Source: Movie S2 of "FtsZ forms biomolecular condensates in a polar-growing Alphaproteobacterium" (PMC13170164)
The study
The authors examine how FtsZ from A. tumefaciens, a tubulin homolog with a disordered linker much longer than that of E. coli FtsZ, organises itself as purified protein and inside living bacteria.

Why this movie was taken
To observe this FtsZ away from its native A. tumefaciens partner proteins, it was expressed in E. coli (strain WM7689, from an MG1655-derived background that keeps its own FtsZ). Green is FtsZ fused at its C-terminus to the fluorescent protein mChartreuse, made from an IPTG-inducible plasmid. Cells were induced with 100 µM IPTG for 2 h, a high expression level that also lengthens cells, then resuspended in water and mounted on agarose pads made with water. Widefield timelapse fluorescence, single green channel, one panel. The printed clock runs from 0 to 1090 s over 110 frames, so about 10 s per frame. Scale bar 2 µm. Cell outlines are not marked.

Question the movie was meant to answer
How is the green FtsZ signal distributed in these cells under these mounting conditions, and does its number, position, shape or brightness change over time?

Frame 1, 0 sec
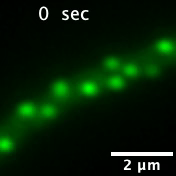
FtsZ is the tubulin-like GTPase that normally polymerises into short, treadmilling protofilaments. These are tethered to the membrane by partners such as FtsA and gather at midcell as the Z ring, which recruits the division machinery. Here A. tumefaciens FtsZ-mChartreuse is overproduced in E. coli, away from its native partners but alongside the host's own FtsZ, which it may co-assemble with or disrupt. The water mount probably also perturbs the cell by hypo-osmotic shock, swelling and diluting the cytoplasm. The movie asks whether the structures formed here are stable or dynamic.

At the start, FtsZ is concentrated in about ten compact, rounded foci along what is probably one elongated cell running out of view at both ends. A weaker haze between them marks the cell body and suggests a dispersed FtsZ pool, though out-of-focus light contributes. The foci lie staggered to either side of the long axis rather than spanning the cell as bands, so no ordinary Z ring is evident. They differ in brightness, probably through protein content or focal depth, and their apparent width of about 0.5 µm is near the blur limit. Condensates, clustered filaments or misfolded aggregates could all look like this; one frame cannot separate them, but exchange, fusion or movement would help.

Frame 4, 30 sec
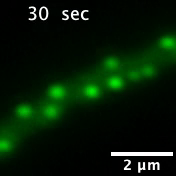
The FtsZ foci are mobile within the cell: over 30 s most shift about 0.1-0.2 µm, in different directions, while two near neighbours barely move. Whole-cell drift would carry them all together, so at least some foci are not rigidly fixed in a common scaffold. Short, uncoordinated steps fit slow, hindered diffusion of large assemblies, perhaps obstructed by the nucleoid and crowded cytoplasm, better than one-way treadmilling. Still, treadmilling inside each focus would be hidden by blur.

All ten foci persist without visible fusion or splitting. One focus dims steadily as it moves toward its faint neighbour, which brightens slightly; their spacing falls from roughly 0.7 to 0.5 µm. FtsZ could be leaving one focus and joining the other through the dispersed pool, but movement in depth would change brightness the same way. Mobility makes firm anchoring less likely, yet aggregates can also diffuse, so condensates are not established.

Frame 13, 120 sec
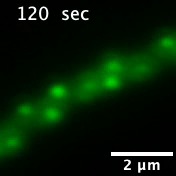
FtsZ foci now appear to coalesce. The two faint neighbours stay separate, about 0.5-0.6 µm apart, until 80 s. They join into one elongated body at 90 s, and by 100 s this is a single compact focus, brighter than either precursor and about as bright as the two together. Pooling of material followed by rounding within about 10 s favours a fluid, condensate-like assembly over a rigid aggregate, though stacking in depth could mimic fusion near the blur limit. The merger weakens the earlier suggestion that one focus was draining into the other, since both persisted until contact.

At the cell's lower visible end, a second focus appears by 60 s and moves up against its neighbour by 90 s, just as that neighbour slides out of view. The single focus left at 100 s lies where the newcomer was, so replacement at the open end explains it better than fusion. Other close pairs approach without merging, so contact may be limiting.

By 120 s several foci, including the merged one, look diffuse while others stay sharp. A similar softening at 40 s reversed, so focal depth is likelier than dissolution.

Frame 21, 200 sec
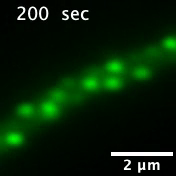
FtsZ stays in discrete, mobile foci over these 80 s, and no clear new fusion of resolved foci occurs. The foci that looked diffuse at 120 s, including the merged one, are compact again by 130-150 s. This supports focal depth rather than dissolution, and shows that the merged body persists as one focus.

Being close is not enough for coalescence: the pair beyond the merged focus stays about 0.5-0.6 µm apart throughout. They may lie at different depths, be held apart by the nucleoid, or resist fusion at their surfaces. Another pair closes from roughly 0.75 to 0.5 µm, one member dimming as the other brightens. The brightening focus elongates at 160-170 s and is rounder by 190 s. It may have absorbed a small, unresolved neighbour and relaxed, but tumbling or overlap would look similar.

Three faint spots are visible by 200 s, two between this pair and the merged focus and one toward the far end. FtsZ may be nucleating new small assemblies from the dispersed pool, though existing foci could simply have entered focus.

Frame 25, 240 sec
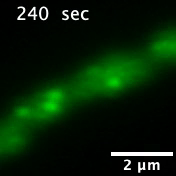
FtsZ probably remains assembled in mobile foci, but much of this population blurs out of view by 240 s. Sharpness falls mainly at 230-240 s: the merged focus, the upper member of the pair beyond it and several others melt into haze, while the pair's lower member and a cluster further along the cell stay compact. The haze also spreads past the earlier cell edge, so tilt or focal drift, with foci at different depths, explains this better than dissolution. Selective FtsZ disassembly remains possible; returning foci would argue against it.

In that sharper cluster, two foci close from about 0.5 to 0.4 µm yet remain two lobes, so contact is not yet fusion. The dimmer one re-brightens by 210 s, weakening the earlier suggestion of a one-way transfer. The two faint spots between this pair and the merged focus are no longer distinct by 210 s, giving little support for stable nucleation. Another faint focus comes into view at 220-230 s beside the blurring pair's upper member, about 0.55 µm from it. It could be newly assembled FtsZ or a focus arriving from another depth. The far-end spot nears its bright neighbour by 230 s, but blur hides whether they join.

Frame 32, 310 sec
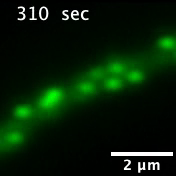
FtsZ was still assembled during the apparent loss at 240 s: foci reappear near their former positions by 250-260 s and sharpen further by 310 s. Such prompt recovery of the same pattern argues strongly for a focal change rather than disassembly and reassembly.

In the close cluster, two FtsZ foci press into and out of contact. They touch and partly blend at 280-290 s, about 0.4 µm apart, separate again into two lobes nearly 0.5 µm apart at 300 s, then form one bright, elongated body at 310 s. Fusion may be starting, but such reversible contact suggests that coalescence is hindered, perhaps by slow surface merging, crowding or a depth offset. Overlap would look the same, so persistence and rounding would be the test.

Further along, a focus between this cluster and the next group becomes clear while its faint upper neighbour fades. Material exchange is possible, but differing depth is simpler. The remaining neighbours, including the pair about 0.5 µm apart, stay distinct, so proximity alone still does not ensure merging.

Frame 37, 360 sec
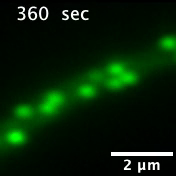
The two FtsZ foci in the close cluster stay two. They look like one round, bright body at 320 s, but a shoulder returns at 330 s and two lobes, now nearly equal in brightness and about 0.4 µm apart, stand out from 340 to 360 s. Most other foci soften at 320 s, so a brief focal shift probably helped: overlap, or one focus sinking in depth, explains the single body more simply than fusion followed by fission. A brief round shape is therefore weak evidence for coalescence; persistence matters more.

Further along, another FtsZ focus moves toward the pair about 0.5 µm apart, closing on the lower member from roughly 0.7 to 0.5 µm. By 360 s the three form a touching cluster with separate peaks, so contact again comes without visible merging, perhaps because their surfaces or the surrounding cytoplasm resist it.

The focus nearest the cell's lower visible end fades, then becomes brightest by 360 s. Refocusing is likely, since other foci sharpen too, but gain of FtsZ remains possible.

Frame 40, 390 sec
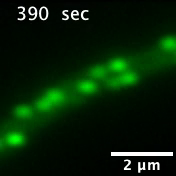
The touching trio of FtsZ foci loosens rather than coalesces. The upper member moves away from the other two, widening its gaps from about 0.5 to nearly 0.6 µm and opening a darker space between them. The lower two stay in contact, but one dims steadily without its partner clearly brightening, so movement out of focus is likelier than absorption. The close cluster nearer the lower visible end also remains two lobes, now about 0.45 µm apart. Together these outcomes suggest that contact is often reversible and that fusion is slow or hindered, although separation in depth could make foci only appear to touch.

The faint upper focus between the groups brightens again while its lower neighbour stays bright and moves about 0.15 µm toward that side of the cell. This weakens the earlier idea of FtsZ exchange between them and favours depth changes. A faint spot toward the far end is seen around 380 s and lost by 390 s, too brief to establish new assembly.

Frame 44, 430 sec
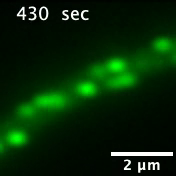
Two pairs of FtsZ foci are pressing into elongated bodies, but neither has clearly coalesced. In the close cluster, one lobe dims at 400 s. The lobes are then bridged from 410 s, and by 430 s they form an even bar about 1 µm long. The bar has swung through the cell's long axis, from about 10° to one side to about 20° to the other, so it stays roughly lengthwise in the cell. Its weak peaks remain roughly 0.45 µm apart, so the pair seems to rotate as a unit without shortening. That could mean the foci adhere, with slow surface merging, though overlapping blur could also bridge them. Rounding would support fusion; renewed separation would repeat the earlier false start.

The lower two of the former trio also blend by 420-430 s, their spacing falling from about 0.55 to 0.45 µm, while their upper neighbour stays separate. That neighbour brightens, but so does the haze along and beyond the cell, so gain of FtsZ is not shown.

Elsewhere, the far-end focus moves about 0.2 µm inward while most others move less, consistent with independent hindered motion. The faint upper focus between the groups dims again, as depth changes would predict.

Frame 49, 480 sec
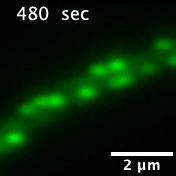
The FtsZ foci still mostly touch without clearly coalescing. The bar in the close cluster stays bridged and tilts slightly over 440-460 s, but two lobes stand out again by 480 s, still about 0.5 µm apart, with the one nearer mid-field brighter. It has neither shortened nor rounded, which fits adhering or overlapping foci better than a rapidly relaxing liquid drop.

The lower pair of the former trio is the better candidate for fusion: it shortens somewhat by 470 s and no longer shows two clear peaks. It remains elongated at 480 s, however, so slow merging, or one partner sinking out of focus, are both possible. Its upper neighbour stays separate, about 0.5 µm away.

The faint upper focus between the groups sharpens from 460 s, while the bright foci and the haze all fall between 450 and 480 s. Assemblies at different depths in a shifting focal plane explain this more simply than FtsZ exchange. A second far-end focus, at the border of view from about 430 s, now persists there, so it is a real assembly entering from the unseen part of the cell or from another depth. A faint spot between it and the former trio, distinct only at 480 s, is weak evidence for nucleation.

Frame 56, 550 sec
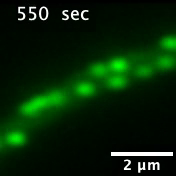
FtsZ gives its best evidence for coalescence since 100 s, while the close cluster shows contact being undone. The lower body of the former trio remains elongated until 500 s, curves toward its upper neighbour at 520 s, and rounds to one compact focus by 540-550 s. Slow fusion and relaxation fit, but the rounded focus is not clearly brighter and holds less signal than the two lobes did at 430 s. One partner may have left focus, or passed some FtsZ to the upper neighbour, although that neighbour's slight brightening is shared by the haze.

In the close cluster, the middle FtsZ focus leaves its bar partner and presses against the dim focus on its other side. Their spacing shrinks from about 0.5 to 0.4 µm, while the former partners open to about 0.55 µm. This argues against the stable adhesion suggested by the bar's rotation.

Toward the far end, two foci move 0.2-0.3 µm in opposite directions, so they are independently mobile. The faint spot there persists for 70 s, making it a real assembly rather than flicker, though its origin was not resolved.

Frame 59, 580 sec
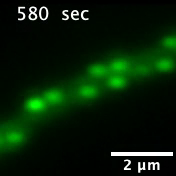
Two FtsZ foci in the close cluster now coalesce, the most convincing fusion since the one at 90-100 s. The middle focus and the dimmer one it had pressed against share an elongated body at 560 s. By 570 s this has shortened to a single focus lying between their former positions, and at 580 s it is rounder and the brightest in view. Pooled FtsZ rounding up within 10-20 s suggests a fluid-like assembly, and the gain in brightness while several neighbours dim argues against one partner simply leaving focus. Since this cluster has rounded and then split before, persistence remains the test.

The former bar partner stays separate, about 0.6 µm away, so contact with one neighbour ended without fusion while contact with another probably succeeded.

The rounded lower body of the former trio also remains a single focus, modestly supporting its earlier merger. The faint spot toward the far end nearly fades; FtsZ may be dispersing from it, but a depth change is equally possible.

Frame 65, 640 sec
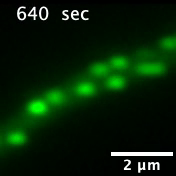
The FtsZ fusion in the close cluster now looks real. The merged body stays a single, rounded focus, the brightest in view, for a further 60 s, whereas the earlier false start split again within about 20 s. That persistence favours true pooling of FtsZ over overlap. Its former bar partner remains separate, about 0.65 µm away.

Toward the far end, another pair of FtsZ assemblies comes together. The faint spot does not disperse, as the last note allowed, but becomes clearer from 600 s. Its bright neighbour moves toward it, and their spacing falls from about 0.7 to 0.5 µm by 630 s, when two lobes still show. By 640 s they form one even bar about 1 µm long. This may be early fusion, but an earlier bar separated again, so shortening and rounding are needed. A very faint patch beside it at 640 s could be another assembly out of focus.

The rounded lower body of the former trio also stays single, while the gap to its upper neighbour widens to about 0.65 µm.

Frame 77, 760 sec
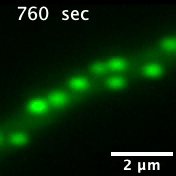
FtsZ completes another probable fusion toward the far end. The even bar seen at 640 s tilts and shortens by 660 s, is nearly round by 680 s, and then persists as one compact focus, brighter than the bar, until 760 s. Shortening within about 40 s, with brightening and some 80 s of persistence, meets the test set earlier and favours pooling of FtsZ in a slowly relaxing, fluid-like assembly. The faint patch beside it is lost after 660 s; absorption and loss of focus are equally possible.

Contact still does not guarantee coalescence. The faint upper focus and its neighbour from the former trio blend at 680 s, about 0.45 µm apart, then separate to 0.6 µm. The merged close-cluster body stays single, its former bar partner still about 0.65 µm away.

The lower focus between the groups blurs into haze at 680 s, then shifts about 0.2 µm across the cell between 720 and 740 s as it sharpens. It is probably moving freely, although merging with an out-of-focus assembly is possible.

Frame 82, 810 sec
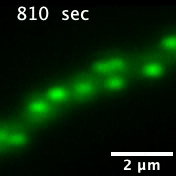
The FtsZ foci remain separate and mobile, and two pairs come into contact without a demonstrated new fusion. The faint upper focus and its neighbour from the former trio close from about 0.6 to 0.5 µm and are bridged into an uneven bar by 810 s. They blended at 680 s and parted again, so this contact means little unless it shortens and rounds. At the lower visible end, a focus moves into view and presses against its neighbour by 790 s, but is too cut off to judge.

Between 790 and 800 s, the merged close-cluster body dims, its former bar partner sharpens, and the focus between the groups spreads into haze. Transfer of FtsZ is possible, but such abrupt, opposite changes along the cell better fit a focal shift across assemblies at different depths. The merged body remains single, now about 0.7 µm from that partner, while the focus between the groups has moved roughly 0.2 µm, consistent with hindered diffusion.

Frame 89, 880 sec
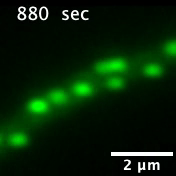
The FtsZ assemblies persist as separate foci through another blurring, with no new fusion completed. At 820 s the merged close-cluster body and the focus between the groups spread into haze while the former bar partner stays sharp. By 840-880 s both return as compact, bright foci and the partner dims. This reversal supports the earlier reading of assemblies at different depths, rather than FtsZ transfer. The merged body, again the brightest, has stayed single for about 300 s since its fusion, and the partner still sits about 0.7 µm away.

The faint upper focus and its neighbour remain bridged for the whole 70 s, longer than their brief contact at 680 s. Their spacing wavers between about 0.4 and 0.5 µm without a steady decrease, and the bar has not rounded by 880 s. Adhesion or overlap fits this better than progressive coalescence, though very slow merging remains possible.

At the lower visible end, the newcomer retreats largely out of view, leaving its neighbour intact, so that contact apparently ended without fusion. The far-end focus moves about 0.2 µm while its neighbour stays put, again showing independent motion.

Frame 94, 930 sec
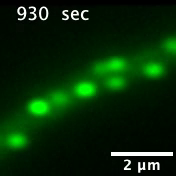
The FtsZ pair that stayed bridged is loosening rather than coalescing. The faint upper focus and its neighbour from the former trio show two lobes by 900 s. The faint lobe then dims to a shoulder, and by 930 s the peaks are about 0.55 µm apart, slightly up from 0.5 µm. The bar never rounded, so slow coalescence loses support. Reversible contact or overlap fits better.

In the close cluster, the former bar partner dims while both flanking foci brighten: the merged body and the focus between the groups. FtsZ could be passing through the dispersed pool from a small assembly to larger ones, as in ripening of droplets. However, the partner's brightness has recovered before, and the haze rises along and beyond the cell while the two bright foci reach the top of the display range, so a focal shift is simpler and their gain cannot be measured. The merged body remains single about 350 s after fusion and about 0.7 µm from the partner.

Other foci mostly move 0.1 µm or less, consistent with hindered motion.

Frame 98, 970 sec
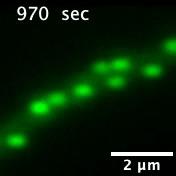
The FtsZ partner in the close cluster was not being consumed. It returns as a compact, brighter focus, mostly between 960 and 970 s, while the merged body and the focus between the groups dim and the haze along and beyond the cell falls. This opposite, abrupt change in assemblies at different depths points to a focal shift, so the ripening-like transfer of FtsZ raised last time loses support.

The same partner is also moving toward the merged body: their spacing narrows from about 0.7 to 0.6 µm and their edges now touch, but two peaks remain. This renewed contact could precede fusion, although earlier contacts often came apart.

The faint upper focus and its neighbour from the former trio keep separating, from about 0.55 to 0.65 µm. This further undoes their long bridge and favours reversible contact or overlap over slow coalescence. All nine foci persist, and the others mostly move 0.1 µm or less.

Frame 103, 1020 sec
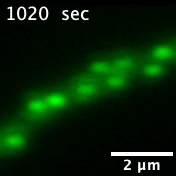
FtsZ assemblies keep meeting and parting without fusing. The faint upper focus and its neighbour from the former trio come back together at 980-990 s, about 0.55 µm apart and bridged, then separate by 1000 s and reach roughly 0.75 µm by 1020 s. In the close cluster, the partner and merged body press to about 0.55 µm at 990 s, then return to 0.65 µm, so this renewed contact also ends without coalescence. Brief encounters probably give surfaces too little time to merge, although a depth offset could mean they never truly touch.

The outermost far-end focus makes the largest move, at least 0.3 µm inward, closing on its neighbour from about 1.0 to 0.65 µm while that neighbour barely shifts. This again indicates independent motion, with no contact yet.

Between 1010 and 1020 s several foci soften into haze while the partner and outermost focus brighten; a focal shift fits better than FtsZ transfer. All nine foci persist.

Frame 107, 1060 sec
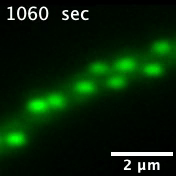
The FtsZ assemblies remain nine separate foci, and the latest approaches between them again end without fusion. The outermost far-end focus stops closing on its neighbour and backs away, widening their spacing from about 0.65 to 0.75 µm while the neighbour barely moves. Its earlier 0.3 µm advance was therefore a transient excursion, as hindered diffusion would produce, rather than sustained attraction. The faint upper focus and its neighbour from the former trio also drift further apart, from about 0.75 to nearly 0.9 µm. The merged close-cluster body and its partner stay edge to edge, about 0.6 µm apart, with two distinct peaks.

Several foci that had softened into haze by 1020 s, including that trio neighbour and the focus between the groups, become compact and brighter over 40 s, while the close-cluster partner and outermost focus dim. This reversal again supports a focal shift. The trio neighbour ends slightly broader than most, so some gain of FtsZ is possible, but no visible focus was absorbed.

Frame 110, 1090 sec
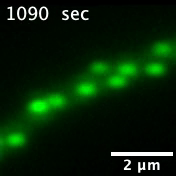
The FtsZ foci make one more contact without fusing: the former trio's upper focus moves about 0.15 µm toward the rounded lower body, closing their gap from about 0.65 to 0.5 µm. Their edges bridge by 1090 s, but two peaks remain, and similar contacts have often come undone. The upper focus's slight broadening at 1060 s has gone, weakening the idea that it had gained FtsZ. The close-cluster pair holds at about 0.6 µm, and nine foci persist.

Over the whole movie, FtsZ stays in compact foci that form no visible Z ring or filament. Most foci remain within about 0.5 µm of where they started, but two travel 1 µm or more along the cell, so confinement is not uniform. Mostly hindered motion, with a few probable fusions followed by rounding (about 100, 570 and 680 s), favours fluid-like condensates whose coalescence is slow or restricted. Clustered filaments inside them remain possible, and most brightness swings reflect focal depth. This movie cannot measure molecular exchange or separate the effects of the water mount, overproduction and host FtsZ.

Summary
FtsZ normally polymerises and is tethered to the membrane as a Z ring. Here, overproduced A. tumefaciens FtsZ-mChartreuse instead gathers into about nine to eleven compact foci, staggered along what is probably one elongated E. coli cell, over a weaker haze that may include dispersed FtsZ. The foci shift independently, mostly by 0.1-0.3 µm over tens of seconds. Most stay within about 0.5 µm of their start, as hindered diffusion would produce, but two travel 1.0-1.3 µm along the cell.

Three encounters probably ended in fusion: at 90-100 s, 560-580 s and 640-680 s. Each pair became an elongated body, then one rounder focus about as bright as the two together. The second stayed single for about 500 s and the third for about 400 s, until the end. A fourth merger, around 540-550 s, is less certain: the product holds less signal than its two precursors. Other contacts separated: overlapping foci at 310-320 s became two again by 340-360 s, and a pair bridged from about 810 to 890 s had opened to about 0.7 µm by 960 s. Apparent loss at 240 s reversed by 250-260 s. The haze along and beyond the cell also climbs slowly and then drops abruptly near 470, 560, 660, 800 and 970 s, as a drifting and reset focus would do, so most brightness swings reflect focal depth. FtsZ therefore behaves most like fluid condensates that coalesce reluctantly.

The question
The movie answers this partly. Distribution is clear: FtsZ occupies discrete foci throughout, with no visible Z ring or filament (0, 550, 1090 s). Position clearly changes, by small independent movements and a few long ones. Number changes modestly, from about ten resolved foci at 0 s to eleven at 550 s and nine at 880-1090 s. Fusions lower the count, while one focus appearing at 220 s and two at 430-480 s raise it, probably from other depths or the open cell end. Shape changes during contact and rounding, as the elongated chain at 550 s becomes a merged focus plus a separate partner. Even isolated foci look about 1.4 times longer in one fixed direction, so this stretch is optical and makes pairs lying that way look bridged. Brightness fluctuates, but focal shifts and clipping of the brightest foci prevent measuring FtsZ gain or loss. Liquid identity, exchange and the water's effect remain untested.

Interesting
1. FtsZ foci often touch without fusing (880 to 1090 s). Their surfaces or internal filaments may resist merging, or they may lie at different depths. Contact without lasting fusion is fairly certain in projection; the cause is not. Fast 3D imaging, FRAP and linker or polymerisation mutants would test it.

2. Some foci seem caged while others roam. After 300 s the focus near the lower visible end has a mean squared displacement of only about 0.01 µm², against about 0.2 µm² for the two long-distance movers. The nucleoid could confine some foci, or cytoplasm in unfed cells could be less fluid in places. Moderate confidence in confinement, low in cause. Tracking with a nucleoid marker, inert particles and added nutrients would separate these.

3. Dimmer and brighter foci coexist for 18 min without clear ripening; the apparent shrinkage at 930 s reversed by 970 s. Exchange through the dispersed pool may be slow or size differences small. Low confidence, given focal shifts. Half-focus and whole-focus FRAP with z-stacks would test this.

4. FtsZ does not leave its foci for filaments here in 18 min. In the paper's Movie S3, a similar long cell full of foci shows long filaments within about two minutes, though its conditions are not given here. If the foci are alike, their FtsZ is still able to polymerise, which would argue against dead-end aggregates. In vitro, E. coli FtsZ condensates formed with SlmA and its DNA site interconvert with filaments on GTP addition and depletion (PMC9974302), so low GTP in unfed cells is one guess. Adding nutrients during imaging would test it.

